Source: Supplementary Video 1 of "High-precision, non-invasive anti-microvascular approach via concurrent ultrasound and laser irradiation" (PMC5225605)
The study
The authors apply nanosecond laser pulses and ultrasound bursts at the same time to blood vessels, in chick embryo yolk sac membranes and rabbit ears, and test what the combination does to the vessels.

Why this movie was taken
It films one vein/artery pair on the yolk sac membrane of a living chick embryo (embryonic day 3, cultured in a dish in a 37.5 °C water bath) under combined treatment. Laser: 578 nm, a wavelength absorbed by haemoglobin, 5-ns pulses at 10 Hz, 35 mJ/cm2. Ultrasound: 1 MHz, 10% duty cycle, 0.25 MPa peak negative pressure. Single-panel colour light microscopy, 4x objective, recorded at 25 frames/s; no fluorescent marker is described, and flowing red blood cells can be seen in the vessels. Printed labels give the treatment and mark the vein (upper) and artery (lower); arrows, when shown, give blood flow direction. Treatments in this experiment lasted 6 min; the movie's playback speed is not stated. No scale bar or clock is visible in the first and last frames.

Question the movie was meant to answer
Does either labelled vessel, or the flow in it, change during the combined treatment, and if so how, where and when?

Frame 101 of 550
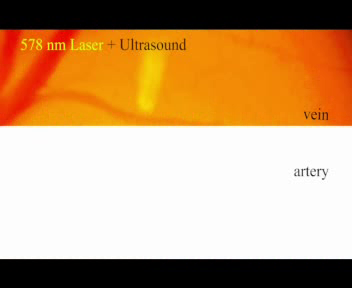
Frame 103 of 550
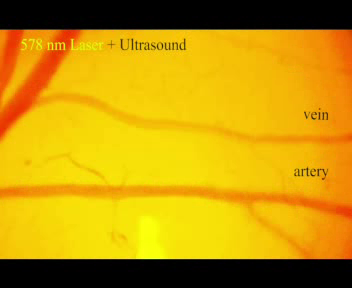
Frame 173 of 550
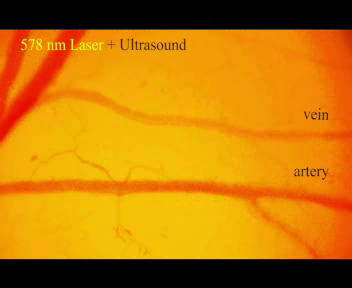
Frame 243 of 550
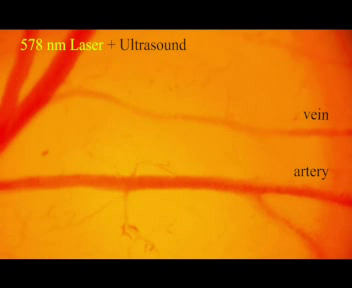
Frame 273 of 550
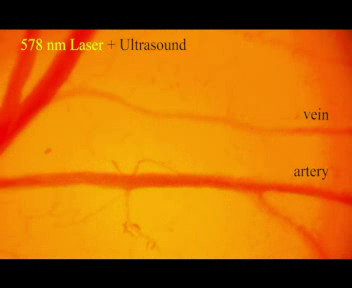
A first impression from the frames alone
The membrane may shorten as well as drift: tissue landmarks move unequally and come closer together. Seen, judged by eye from the contact sheets: all tissue shifts the same way, but landmarks on the trunk side travel farther than those on the far side. The dark spot comes closer to the twig node by very roughly a sixth, part of it across the cut at frame 213. The twig node and side-branch origin approach by a smaller fraction. The vein's bends also seem to close up, and the artery develops a low hump near its twig. A rigid stage shift would keep these distances. Inference: tissue could be contracting or heat-shrinking toward the exposed zone, or the yolk surface could be tilting or losing tension. Contracting or slackened tissue could squeeze a low-pressure vein shut while sparing the artery, a cause the notes never considered.

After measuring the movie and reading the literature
Yolk membrane compresses during treatment, beyond stage drift
In two of two filmed chick embryos, landmarks on the yolk-sac membrane came closer together during laser-plus-ultrasound treatment (up to about 18% in one), so the picture shows deformation and not only drift; what causes it is unknown, and it probably did not squeeze the vein shut.

Limits first: there is no untreated, laser-only or ultrasound-only movie, and one view gives no depth. What follows rests on two treated embryos.

The first reader was right that the membrane does more than drift. In this day-3 yolk sac, tissue slides right, and tissue near the big trunk vessel slides twice as far as tissue on the far side. The dark spot and the artery's twig node close from 87 to 72 px, and node to side-branch origin from 134 to 127 px. A repeat with fixed templates gives the same (88 to 71, 133 to 127). All five horizontal landmark pairs shorten. Distances across the vessels change less and one grows 6%. Rigid shift and uniform scaling both fail. One result tempers this: over the whole field, the fitted shrinkage is similar on both axes, so only the left region is clearly one-directional.

Closing is gradual inside the uncut stretch 213-478. Flicker timing suggests frames 86-470 are accelerated; the stable opening lasts about three seconds and is no proper baseline.

The paper's photographs corroborate it. Fig 3a,b are this embryo, with about 9% shortening by eye; text and supplements never mention it. Video 2 shortens by 3-7%, again unevenly. I do not use its vein as an unaffected control, because my own unstable measurement hints that it paled.

A tilting surface steep enough for 18% should blur the spot, which stays sharp where deliberate blurring is detected. Lens aperture is unknown, so tilt may contribute.

The suggested consequence, squeezing the vein shut, is not supported. Shortening on the left runs along the vein. Blood absorbance fell by 89, 81 and 80% at three positions with different strain, and left-vein absorbance stayed flat while the left region shortened 4% in frames 88-212. Against that, the largest vein losses sit across the cuts at 86 and 213, where tissue also jumps, so a shared hidden event is possible.

The trigger is untested. Yolk rolling, warming or slackening in the dish is most likely; treatment-induced contraction or pushing is possible. The nearest opened paper shows that withdrawing yolk slackens the chick membrane at earlier stages; what is left as new is shortening during this treatment. The practical lesson: in these two embryos, position-dependent strain of 3-18% underlies before/after vessel comparisons.

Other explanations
Two separate questions. GEOMETRY: (1) true in-plane deformation about 75%. (2) Tilt or doming about 20%: an 18% loss needs about 35 deg if the patch began flat, putting the left side about 0.4 mm out of plane (scale from Fig 3). The spot does not blur (SD 1.57/1.45->1.45/1.13 px); blurring the last frames by a 5-px-radius disc gives 2.4/2.2. Lens aperture is not stated, so disfavoured, not excluded. (3) Zoom or refocus as sole cause, under 5%: shortening is steady inside 213-478 and uneven. (4) Rigid shift or splices alone: rejected (9-px residual; 80.9->73.5 px within one uncut stretch). TRIGGER: (5) handling (yolk rolling, warming, slackening after transfer) about 65%; fits sideways drift, but no untreated movie. (6) Treatment-induced contraction, heat shrinkage or radiation-force push about 28%; 2 of 2 treated embryos and after-photographs keep it, but the 8-mm laser spot exceeds the roughly 3-mm field, so strain cannot be mapped to the laser edge. (7) Growth or other, remainder.

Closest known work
Nearest: PMC10241863 (passages opened): yolk extraction relaxes the chick vitelline membrane, which wrinkles; tension falls day 0 to day 2. Same: membrane slackness deforms the system. Differs: day 0-2, no laser/ultrasound, no vessels; left as new is shortening of vascular yolk sac at day 3 during this treatment. PMC5225605 (source, opened): same embryos, vessel effect only; strain visible in Fig 3, undescribed. PMC9490332 (passages opened): blastoderm edge keeps membrane tense. PMC12448061 (passages opened): later use on chicken skin vessels; searched words returned no tissue shrinkage. PMC9384428 (passage opened): lists vasoconstriction, clotting and bleeding as effects; nothing on tissue shortening. PMC9020880: abstract opening only.

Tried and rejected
Rigid and similarity fits (fail). Phase correlation (function error; replaced by template matching). Tracks of the vein-side capillary, upper net and faint dot jumped or crept; the first two were not used, and the faint dot entered only the affine fit, which weakens that fit. Video 2 vein width: 1-40 bright frames per window, widths 4-13 px and one failed window; between 75-89 and 340-366 integrated absorbance fell 0.97->0.72, which goes against treating that vein as unchanged, so the vein-spared argument from Video 2 is not used. Searches found no report of this shortening.

